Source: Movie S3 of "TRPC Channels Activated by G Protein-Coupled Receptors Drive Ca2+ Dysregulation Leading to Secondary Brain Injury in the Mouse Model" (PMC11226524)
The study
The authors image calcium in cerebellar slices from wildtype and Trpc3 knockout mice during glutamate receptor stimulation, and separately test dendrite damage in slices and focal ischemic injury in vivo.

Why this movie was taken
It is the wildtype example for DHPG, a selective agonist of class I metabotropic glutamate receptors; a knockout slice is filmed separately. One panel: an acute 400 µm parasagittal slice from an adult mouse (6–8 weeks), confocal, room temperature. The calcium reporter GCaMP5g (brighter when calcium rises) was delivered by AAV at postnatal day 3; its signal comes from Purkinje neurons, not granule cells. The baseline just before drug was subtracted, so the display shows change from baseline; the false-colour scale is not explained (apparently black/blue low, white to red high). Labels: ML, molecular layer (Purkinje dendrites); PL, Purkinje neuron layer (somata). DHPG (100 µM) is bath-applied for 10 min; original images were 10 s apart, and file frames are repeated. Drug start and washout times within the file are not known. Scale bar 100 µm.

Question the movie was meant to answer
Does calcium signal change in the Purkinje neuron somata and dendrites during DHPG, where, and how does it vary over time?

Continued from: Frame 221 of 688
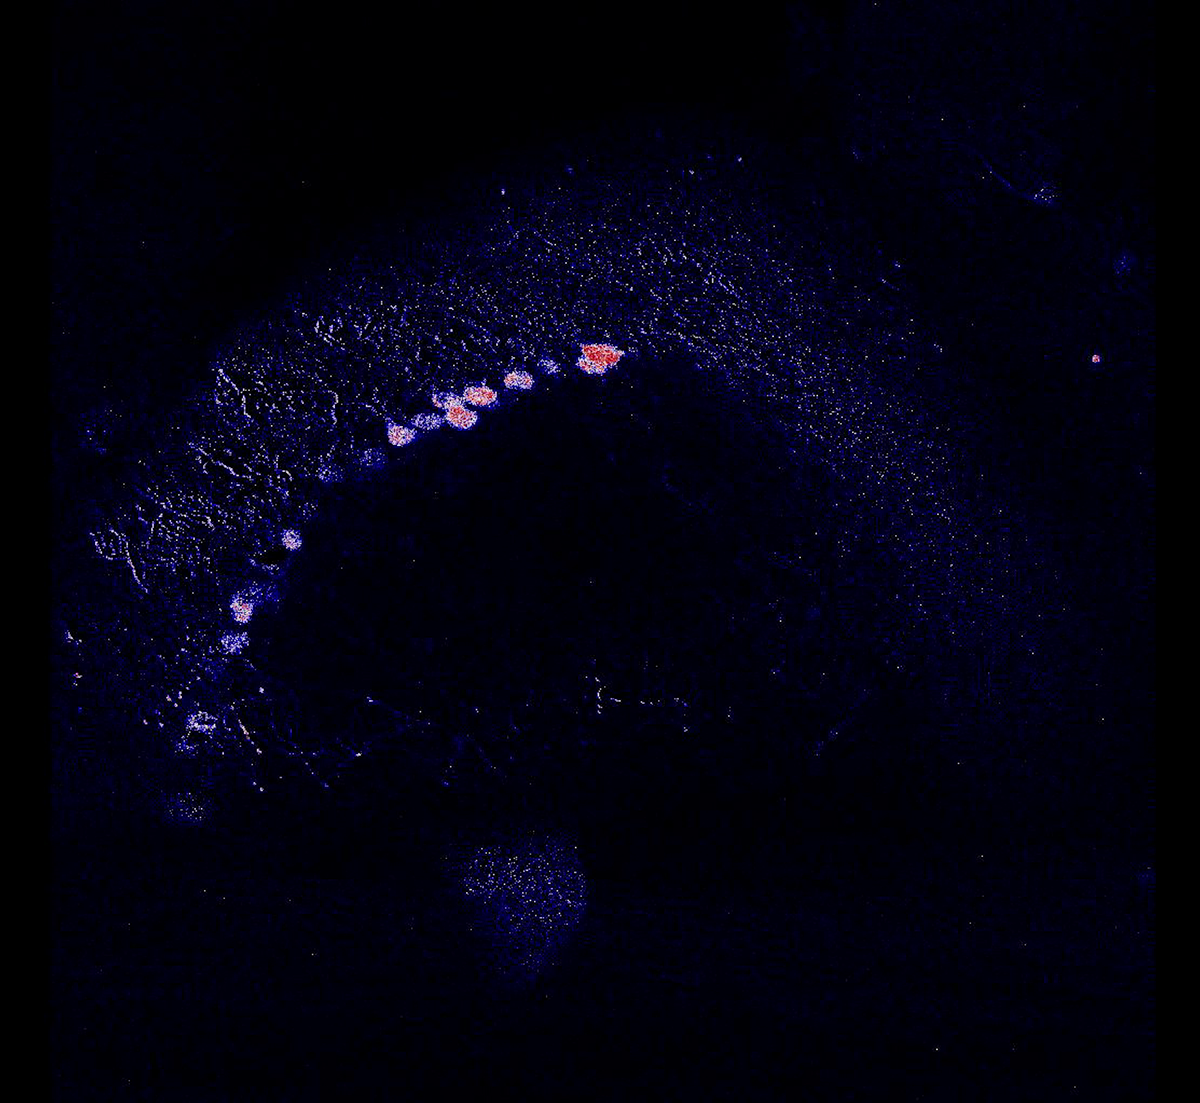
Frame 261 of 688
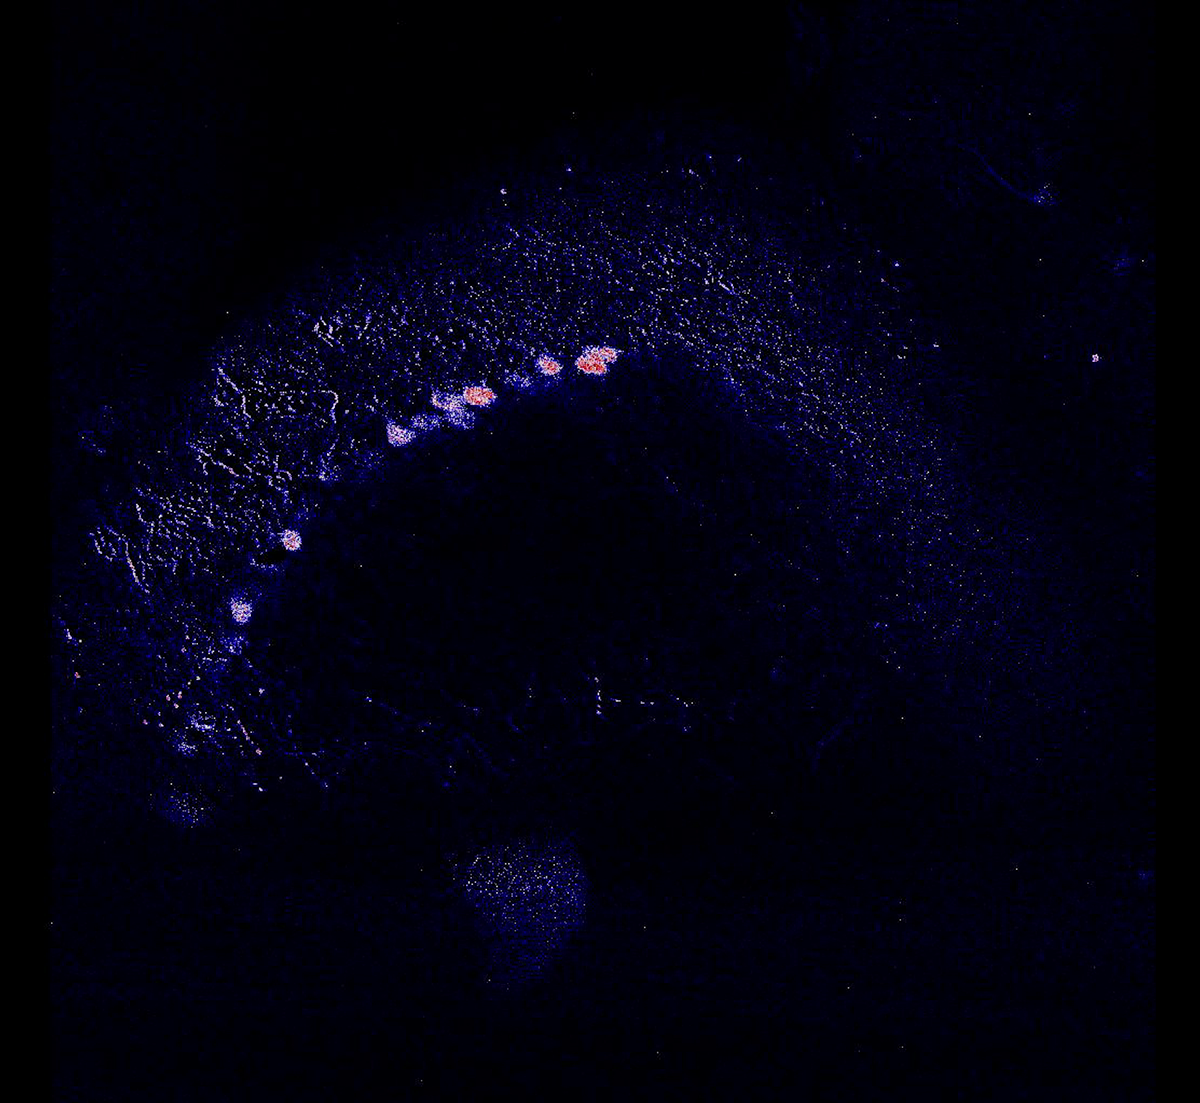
Purkinje somata are taking turns in the response, and some now rise a second time. Over four new images (40 s), one cluster soma climbs to a peak in the first image, then drops to weak by the last. Its neighbour, which had dipped from its first peak, climbs back almost to that peak before easing. Closer to the far end of the row, one soma fades stepwise while the small soma beside it, also an early responder that had fallen by about half, turns strong again. The far-end soma itself begins to fall in the last two images just as the adjoining cell overlapping it reaches full strength. Further down the limb, a late-starting soma is still rising to its peak while the lowest responders dim.

A second rise shows that these cells had not used up their mGluR1 response or their calcium stores during the first one. With DHPG probably still present throughout, each cell seems to cycle between supply and clearance, through bursts of voltage-gated entry or rounds of IP3-driven release; the movie cannot say which.

Thin bright dendritic outlines persist almost unchanged, so they probably reflect slight tissue shift against the subtracted baseline rather than calcium release. No coherent dendritic rise appears.

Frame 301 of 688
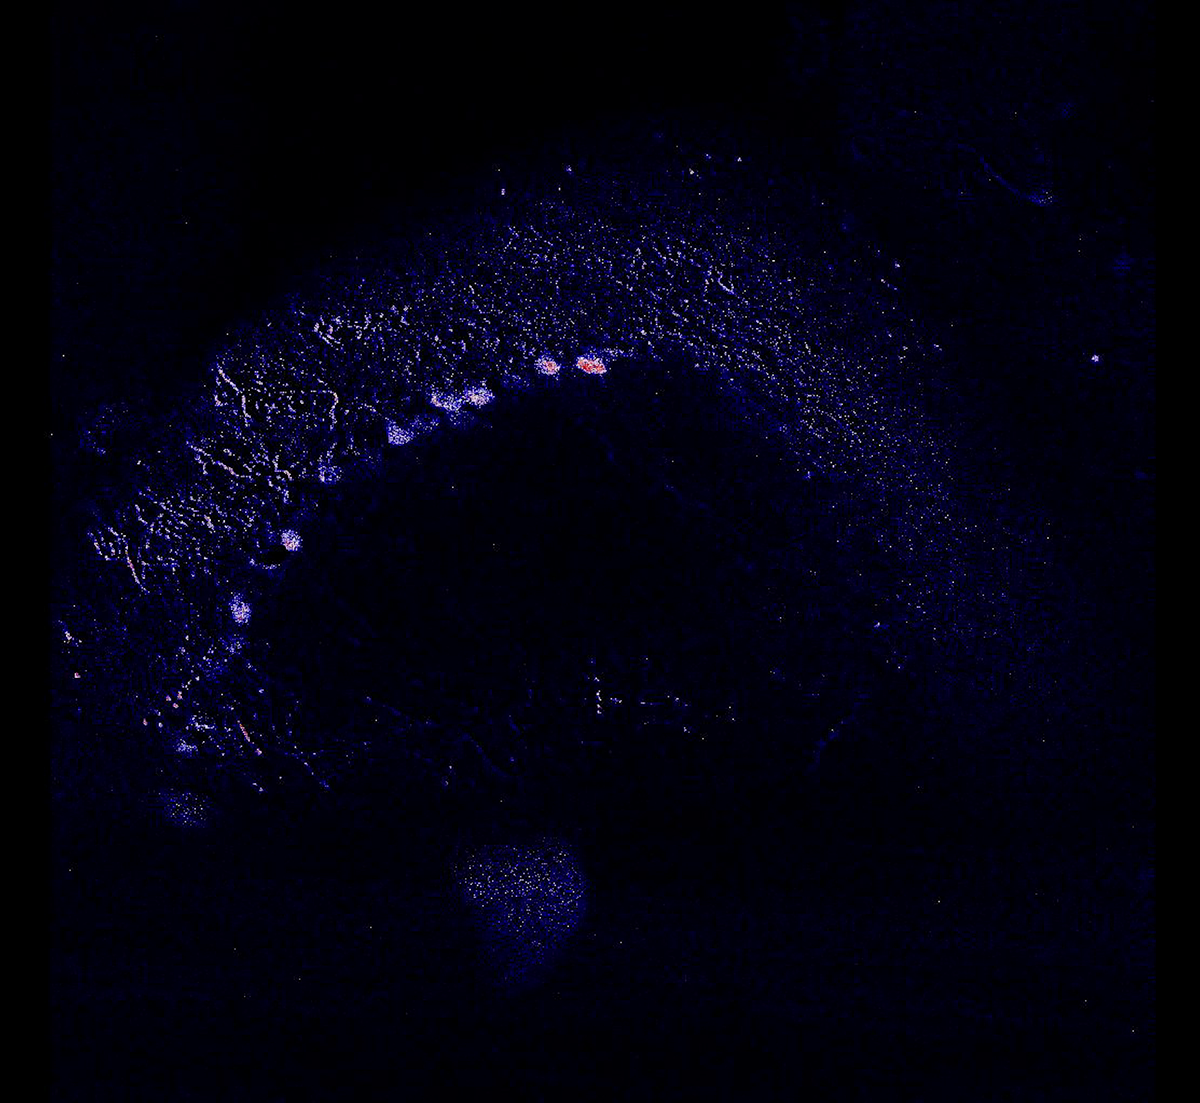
The Purkinje response is now mostly waning, with far less of the turn-taking seen before. Over four new images (40 s), the cluster soma that rose a second time falls stepwise to a moderate level. At the far end of the row the two overlapping cells have exchanged roles: the original far-end soma loses most of its remaining signal in the first two images, while the neighbour that joined later stays high, as does the small soma next to it. The somata further down the limb dim slowly, and one faint soma between the cluster and those lower cells gains a little signal. In the opposite limb, one or two very faint soma-sized spots near the crest show slight, brief signal.

Each cell is probably losing its calcium supply at its own pace as pumps clear the excess. The neighbour's persistence beside a failing cell makes focus loss an unlikely full explanation, and with the application probably still running, washout is unlikely too. Calcium feedback onto TRPC3, which from other work limits the channel (PMC6116156), mGluR1 desensitization, emptying stores or altered firing are all possible. The arbor still shows no coherent rise.

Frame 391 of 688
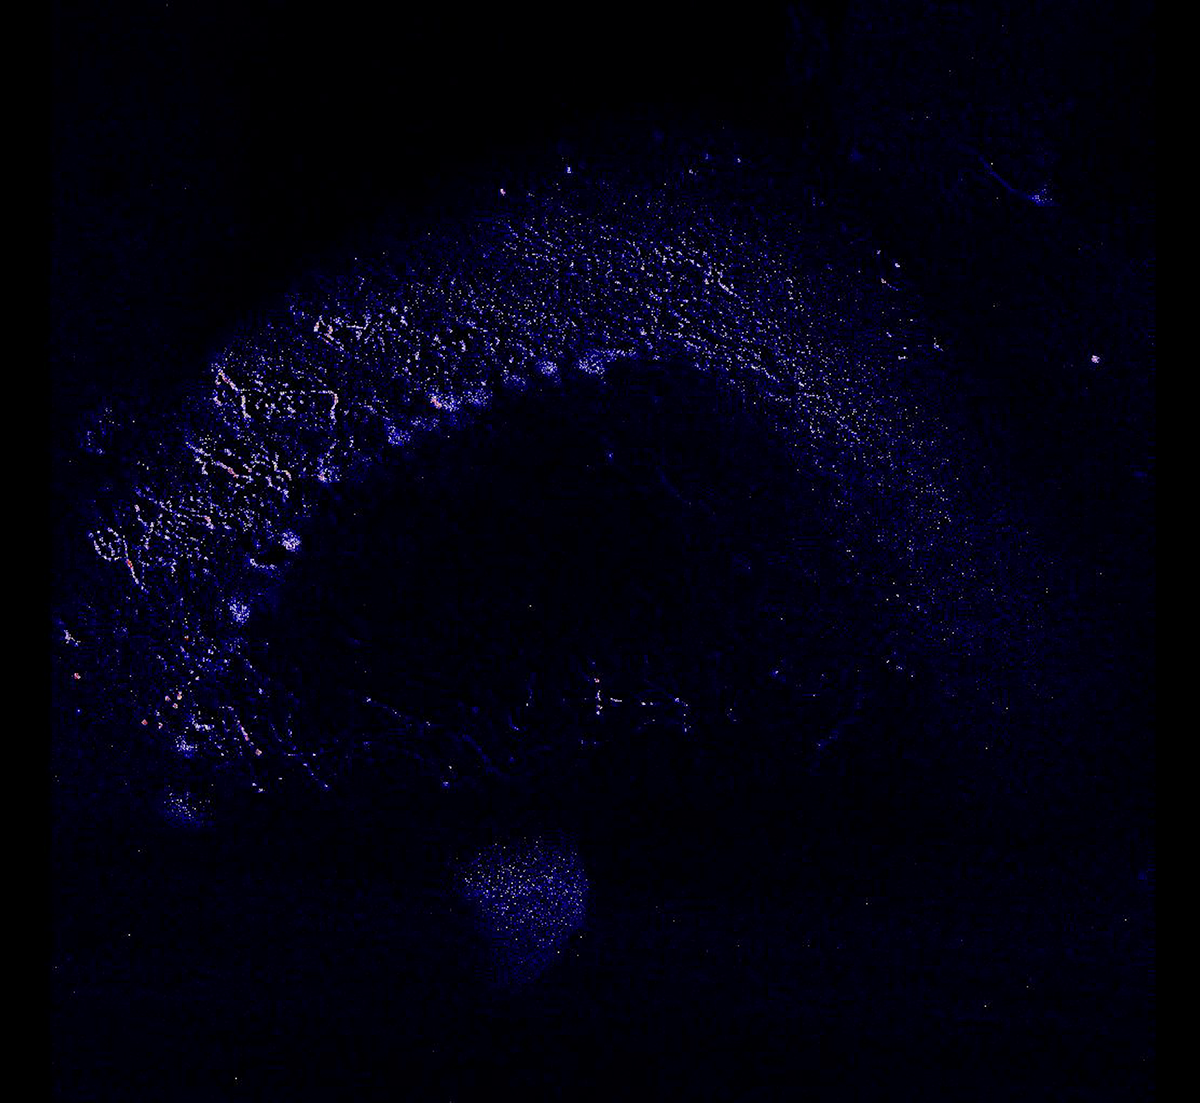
The Purkinje neurons have ended the strong phase of their calcium response, and no soma rises to replace those that fall. The last strong cell, the late joiner at the far end of the row, falls steadily to about half its signal within 40 s, then drifts lower over the rest of the 90 s interval; the small soma beside it follows more gently. The cluster fades to weak. The two somata further down the limb barely dim, the upper one holding a moderate, almost flat signal that now stands out as a slow plateau rather than a transient.

Calcium supply in most cells has probably fallen to what membrane and ER pumps can clear. At about four minutes after the first rises this is probably happening with DHPG still present, through mGluR1 desensitization, feedback inhibition of TRPC3, depleted stores or altered firing.

Weak somatic signal persists, perhaps residual calcium. However, dendritic outlines sharpen as the somata dim, and so do fine processes in the granule cell layer. Dark gaps beside the dendritic outlines widen too, as expected when tissue moves off its baseline image; a calcium rise would fill such gaps. Baseline mismatch could therefore contribute to the somatic remainder. The arbor still shows no coherent rise.

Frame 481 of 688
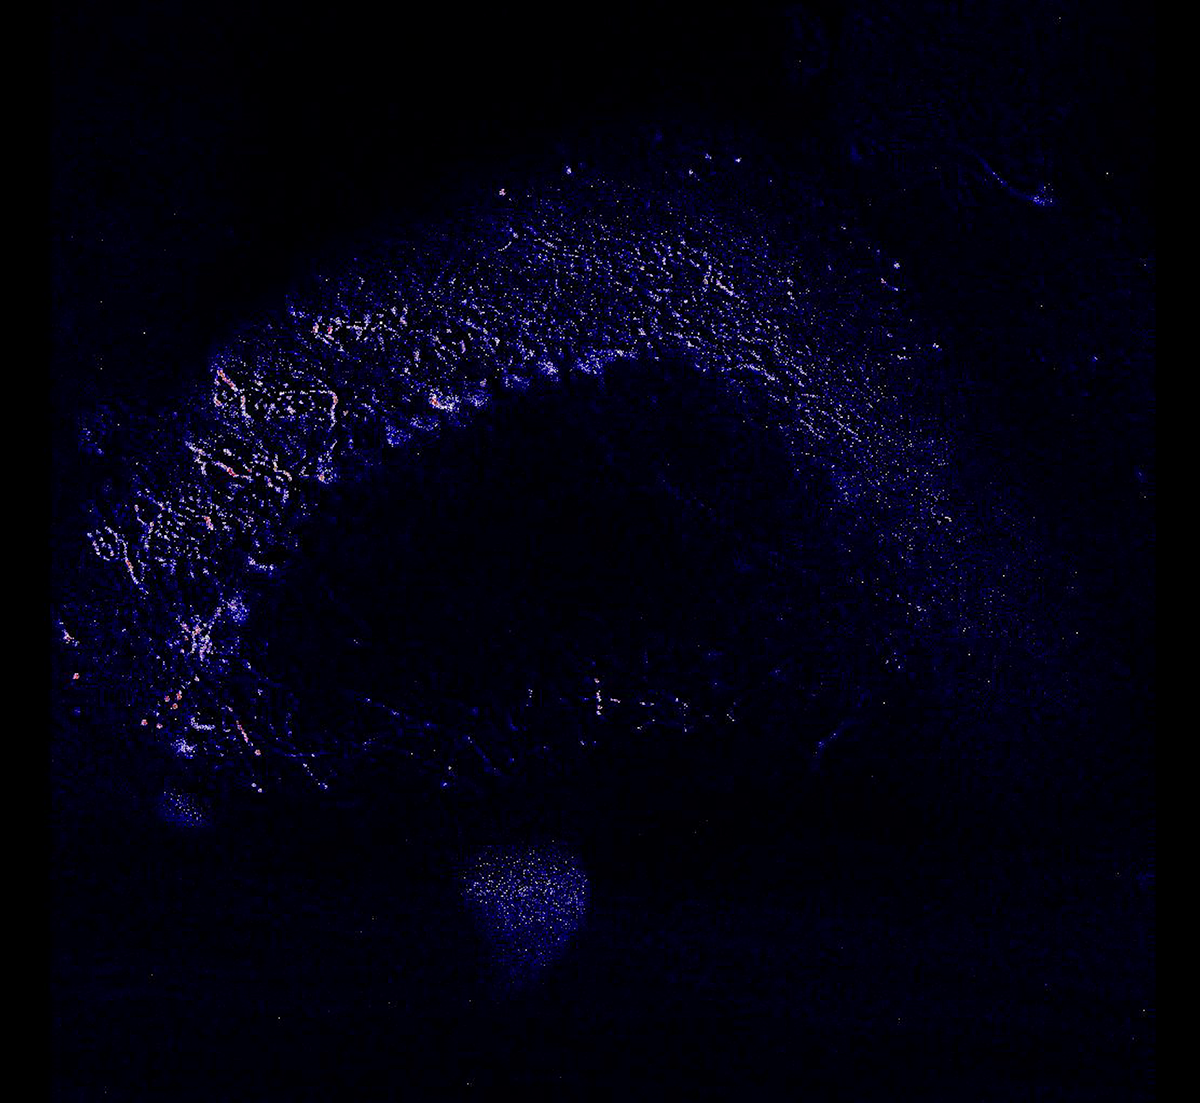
The Purkinje somata stay mostly in their weak late phase, but calcium activity now reappears in a dendrite. Beside the lower of the two somata further down the limb, a small branched patch in the inner molecular layer emerges faintly, becomes strong in one 10 s step, holds for two images, falls back by more than half, and is climbing again in the last images. Neighbouring outlines hold steady throughout, so growing tissue shift cannot easily explain it. The patch reaches toward the adjacent soma, which stays modest, so it is probably that cell's proximal dendrite. Repeated or prolonged TRPC3 depolarization with voltage-gated entry would fit; local IP3-driven release is an alternative.

Two somata also change. The upper soma further down the limb, which held its plateau for about four minutes, loses nearly all its signal over about 40 s; the sharp rim nearby belongs to a separate, dark neighbour. In the opposite limb, one soma in the Purkinje layer rises weakly and stays raised, the clearest sign so far that a cell there can respond.

At roughly 5.5 minutes after the first rises, mGluR1 signalling has therefore probably not shut off everywhere, although spontaneous activity remains possible. The wider arbor shows no comparable rise.

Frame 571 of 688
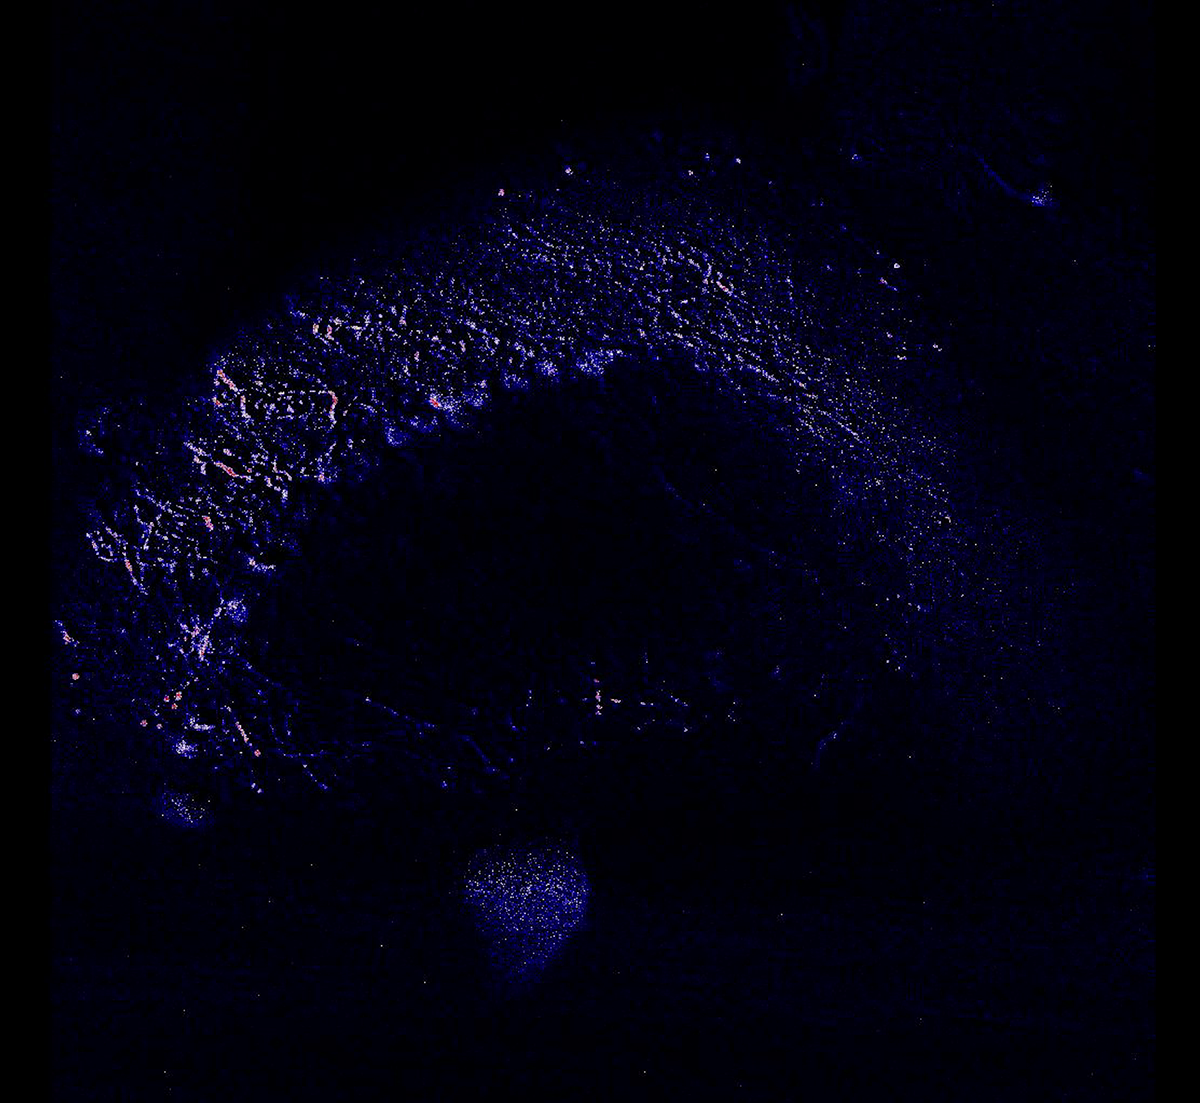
The proximal dendrite beside the lower soma further down the limb keeps its calcium raised for roughly 75 s, is strongest in the middle and later part of that time, then loses nearly half of its rise over about 20 s. A thin process joins the branched patch to the adjacent soma, supporting the view that they are one cell. That soma stays modest and dims slightly, so the dendrite is probably gaining calcium locally.

A rise this long needs continued supply: prolonged mGluR1-driven TRPC3 current, repeated voltage-gated spikes missed at 10 s sampling, or store release could provide it. The partial fall shows clearance gaining on supply rather than the event ending.

The weak soma in the opposite limb reaches its highest level early in the interval and then eases. The other somata stay weak, without new strong transients. At about seven minutes after the first rises, those cells are probably desensitized, store-depleted or limited by feedback while DHPG is still present. Elsewhere in the molecular layer, fixed dendritic outlines sharpen slightly, in the opposite limb too, which fits tissue shift better than a calcium response.

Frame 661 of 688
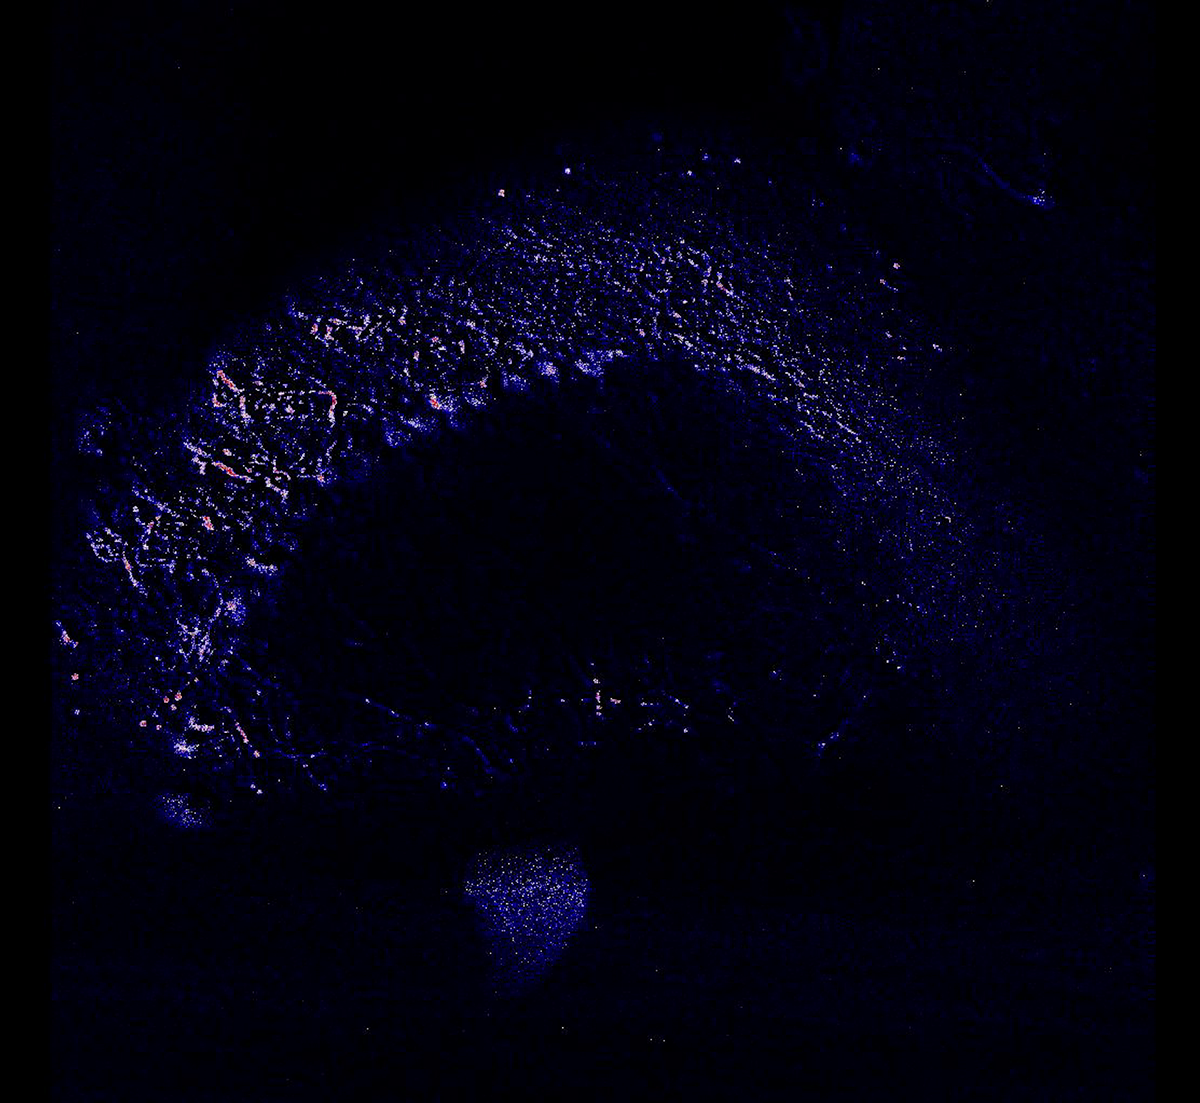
The Purkinje neurons stay in their weak late phase, with the main calcium activity still in the proximal dendrite beside the lower soma further down the limb. That branch recovers most of its lost signal within 20 s, stays raised for about half a minute, then declines to about half of its earlier rise. The process linking it to its soma is clearest shortly after, while the soma itself hardly changes. Renewed rise in the same branch fits waning local entry or release better than a single event that had finished.

A faint soma next to that cell, which had responded weakly in the first wave, brightens briefly, peaking for about one image before falling back. It is small, but it shows that a cell can still produce a second somatic transient more than eight minutes after the first rises, so the pathway is probably damped rather than lost. No strong somatic transient returns, and no rise sweeps through the arbor. Desensitization, feedback on TRPC3, depleted stores or altered firing could hold most cells down. The fixed dendritic outlines keep their shape and sharpen slightly, so they still look more like tissue shift than sustained dendritic calcium.

